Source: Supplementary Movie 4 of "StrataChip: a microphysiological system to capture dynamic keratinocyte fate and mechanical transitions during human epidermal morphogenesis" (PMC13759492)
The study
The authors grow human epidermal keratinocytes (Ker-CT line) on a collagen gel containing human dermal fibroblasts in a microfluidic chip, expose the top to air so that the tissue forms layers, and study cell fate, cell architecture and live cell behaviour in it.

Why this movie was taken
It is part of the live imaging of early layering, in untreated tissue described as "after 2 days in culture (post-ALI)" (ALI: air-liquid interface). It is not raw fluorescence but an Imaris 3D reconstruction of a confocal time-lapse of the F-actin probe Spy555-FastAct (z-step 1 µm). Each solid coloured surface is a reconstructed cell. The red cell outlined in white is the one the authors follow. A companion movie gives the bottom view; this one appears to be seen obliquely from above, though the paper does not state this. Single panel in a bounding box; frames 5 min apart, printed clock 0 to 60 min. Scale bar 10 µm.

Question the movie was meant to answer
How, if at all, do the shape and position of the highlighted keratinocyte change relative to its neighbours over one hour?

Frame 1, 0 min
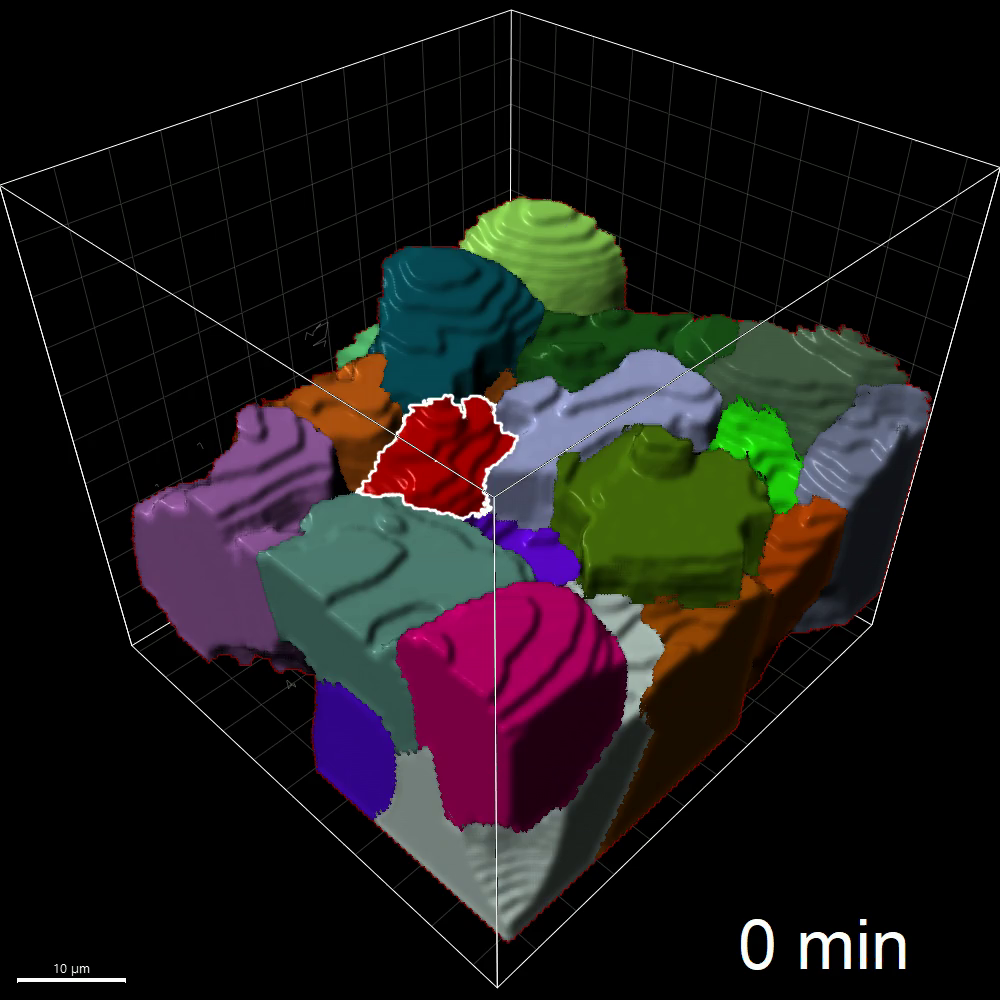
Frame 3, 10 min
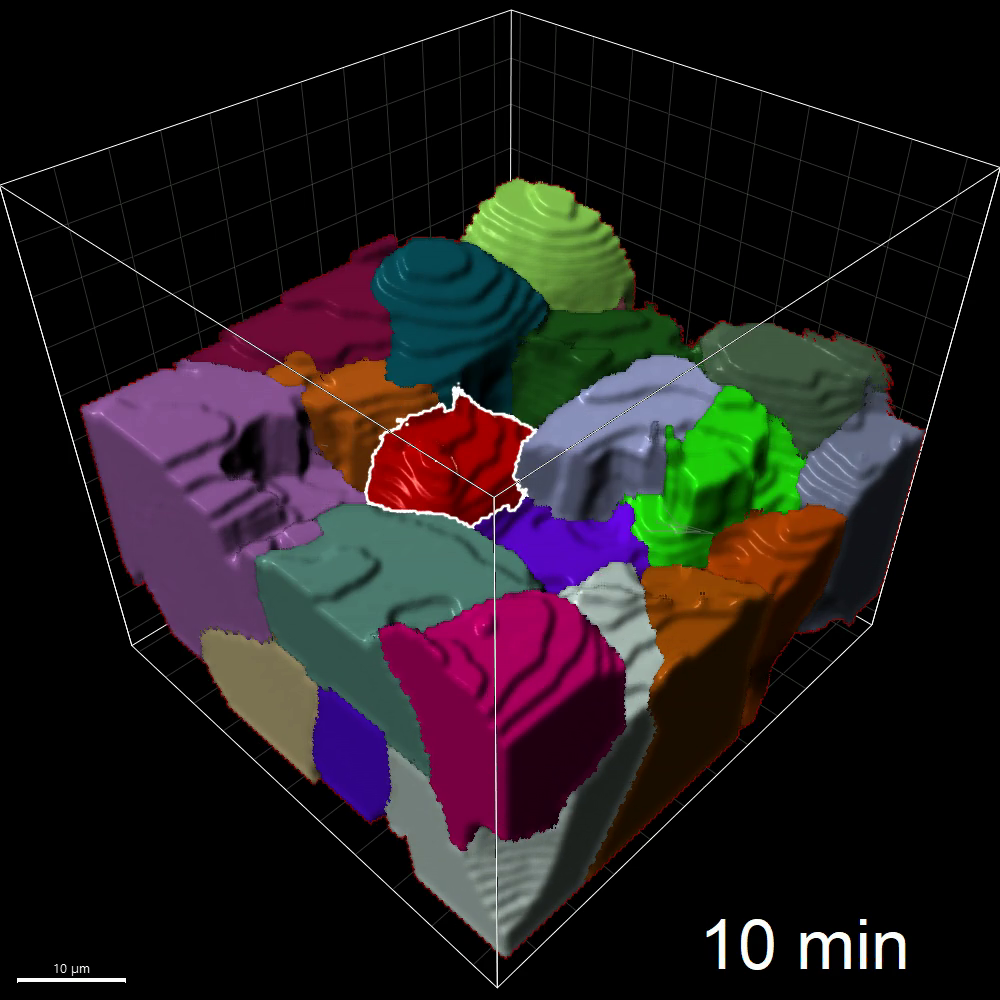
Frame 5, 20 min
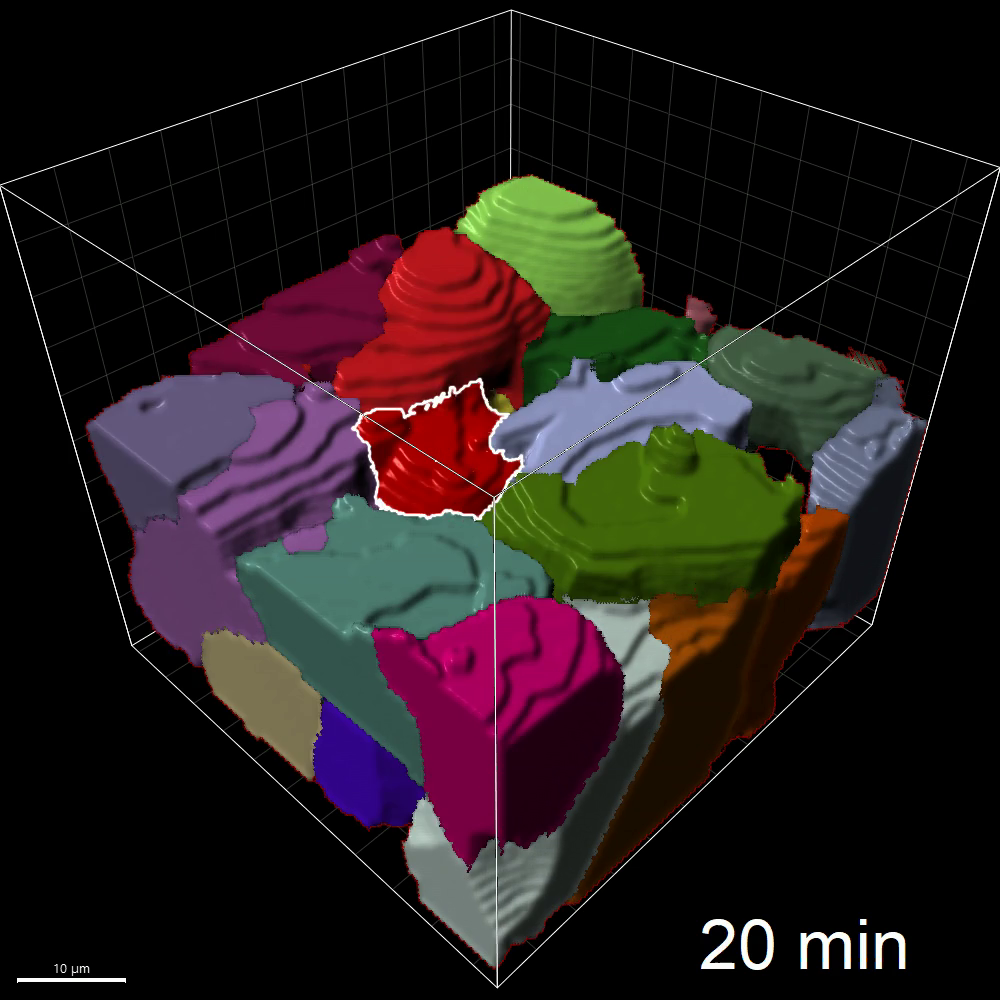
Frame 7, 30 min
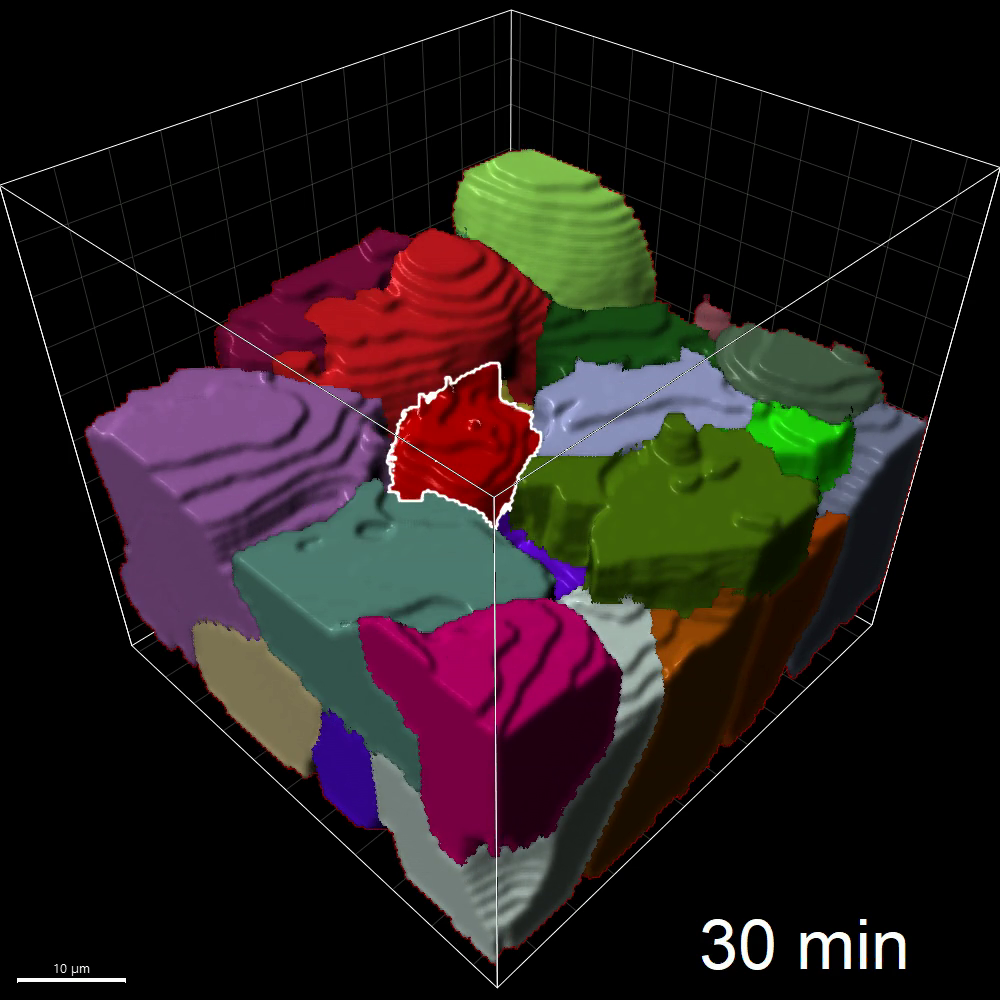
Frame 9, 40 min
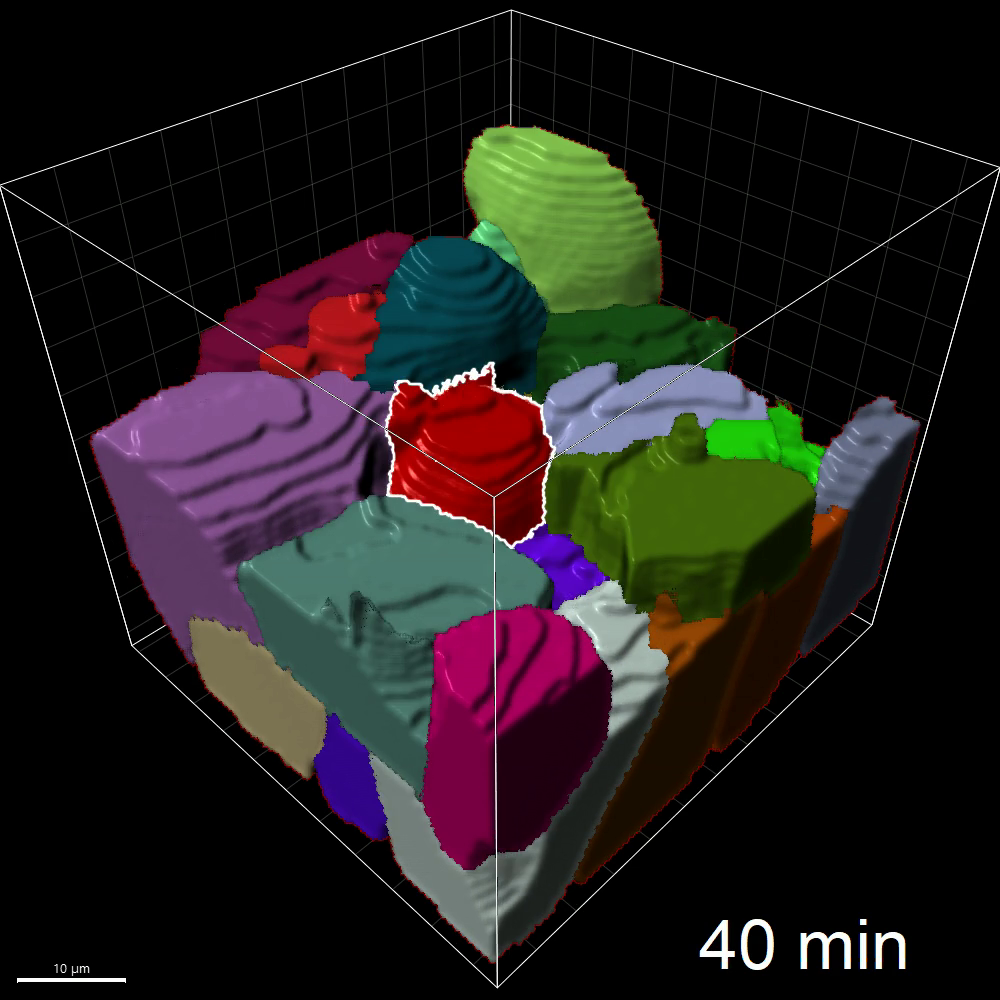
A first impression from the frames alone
A keratinocyte leaves the basal layer by withdrawing its base and rounding its upper body, with almost no climb. Seen here: the outlined cell changes from a low irregular wedge to a broad, steep-sided dome in one hour. It gains only about 2 µm on the tall cell and stays well below it. From the notes on the companion views: its underside shrinks from about 350 to 150 µm² between 20 and 60 min, its summit height above the gel barely changes, and its underside ends about 8 µm off the gel. Inference: detachment here means the cell shortens toward an upper body that is already in place, so a view from above nearly misses it. Partial uncovering by neighbours inflates the apparent growth of the dome.

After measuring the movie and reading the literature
Skin cell lifts its base while top stays
In the one filmed event, a human skin cell closed its base and left the gel within about an hour while its top rose only about 2 µm; the dome that seems to grow in the 3D model was already there at the start in the underlying image slice.

A basal keratinocyte must give up the gel to join the layers above. It could climb bodily, or already reach upward and pull in its foot. The first reader argued for the second from 3D models of one cell. I could follow only that same cell (1 of 1). The decisive tests, its volume and true 3D contact area and an adhesion marker, need data that are not available. The companion F-actin section (Movie 3) allows a partial test.

In that section the cell is tall from the start: summit 23.5 µm above the gel, upper body 25 µm wide. Contact with the gel shrinks from 22 µm to 4.4 µm at 40 min and none at 45 min, give or take some minutes because saturated actin blurs the boundary; by 60 min the underside is 6 µm up. The summit gains 2.3 µm, between its two neighbours (+1.8 and +3.7 µm). Nuclear height, read by eye, stays at 16-17 µm. Heights are taken from the gel because the tissue drifts about 9 µm. The bottom-view model agrees in direction, 348 to 143 µm² from 20 to 60 min. It lags, though, still showing 249 µm² at 45 min, and a bright stalk reaches the gel at the end, so a remnant foot is not excluded.

The upper-body part of the claim is weaker. Movie 4's visible area grows 92 to 221 µm², yet the section shows a broad dome at 0 min that narrows to 22 µm while its area above 12 µm rises 10%. I infer uncovering or segmentation; out-of-plane growth would also fit. The outline ends more convex (solidity 0.91 to 0.97, after a dip). Section area falls 28%, which counts against simple redistribution unless contents left the plane.

F-actin piles up around the closing base, saturated area 9 to 48 µm² at 35 min, then 14, while a control box stays below 5, though general brightness also rises somewhat. Another profile then occupies the gap. Whether the cell constricts or a neighbour undercuts it is untested.

The source paper states the main point in words: progressive loss of matrix attachment without division. I found no measurements for this cell in the passages read; Fig. 4 was not supplied. The nearest paper opened, on adult mouse skin, follows footprint loss over about 36 h without an obvious actin ring, and itself cites rapid actomyosin extrusion elsewhere. What is left as new is one fast, actin-rich human case. A look-alike in Movie 6 is ambiguous. I score it a new case of a known kind.

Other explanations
1) A thin foot missed by segmentation or lying outside this section: about 15%. For: bright stalk to the gel at 50-60 min; Imaris labels swap in neighbours; Movie 5 underside stays large longer than section contact. Against: in the section an actin boundary closes under the cell, and Movie 5's underside shrinks at every step from 25 min on.
2) Sideways shift of the base out of the fixed section: about 10%. For: the same Movie 5 mismatch. Against: the bottom view shrinks too, which a shift alone would not give.
3) The whole cell climbs: about 5%. Against: summit +2.3 µm, within the neighbours' range.
4) Neighbours undercut or squeeze the cell (a rival for the driver, not for the shape change): about 45%, not excluded. For: the left-hand actin wedge moves inward and a profile ends up below. Against: the blue neighbour's underside shows no clear net gain, 320 to 346 µm² with a dip to 288.
5) Dying-cell extrusion: about 5%. No blebbing or fragmentation seen by 60 min; no death marker, and the cell's section area does fall.

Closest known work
NEAREST: PMC9729105 (Cockburn 2022; opened by keyword), live mouse epidermis. Basal cell-ECM contact (72 cells) and widest upper section (68 cells) followed before exit; shape change over about 36 h, without obvious ring-like actin or myosin. Same: footprint followed separately from the upper body. Differs: adult mouse, many cells, much slower. LEFT AS NEW: one human cell in early layering whose last 22 µm of contact in section goes within the hour, with F-actin bright at the closing base, and no widening of the upper body in that section. Cockburn itself notes rapid actomyosin-based extrusion in embryonic epidermis, so a fast actin-rich exit is not new as a kind.
PMC5849617 (Nekrasova 2018; opened by keyword): Dsg1-Tctex-1-cortactin-Arp2/3 actin promotes keratinocyte delamination, including in human organotypic cultures; in the passages read, scored from positions of GFP cells, no single-cell shape record.
PMC8163813 (Damen 2021; opened): mouse skin explants, 46 delaminating cells followed by nuclear reporter every 7 min; no cell outline in the passages read; example cell moved suprabasally and divided.
PMC13120672 (opened by keyword): integrin β4 or laminin loss and delamination in mouse; no matching shape record in the passages read.
PMC7616279 (not opened): basal delamination in a mouse embryonic 3D culture.

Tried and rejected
Screen positions in Movie 4 as a height measure: the front cell's top moves down the screen and the light-green cell's up, so unsuitable; the reader's '+2 µm on the tall cell' was not re-measured that way (the section gives +2.3 µm from the gel). Colour-only segmentation merged the red cell with relabelled red neighbours at 20, 30 and 35 min; replaced by the white outline. Movie 6 left-hand round cell: upper profile 72 to 315 µm² from 15 to 60 min, lower profile 114 to 2, base actin 2.7 to 21 µm²; a membrane separates the two until about 45 min, the 0 min segmentation failed, and unlike the main cell the upper profile grows a lot, so not counted. Movie 7 shows the division event as an isolated cell in the 4 frames viewed. Movie 2: six frames viewed, field changes too much to follow a cell. Movies 1 and 8 not opened. Contact thresholds: width at 3 µm also falls 20.8 to 0 by 45 min, but width at 8 µm only 20.4 to 10.7, then 15.6.

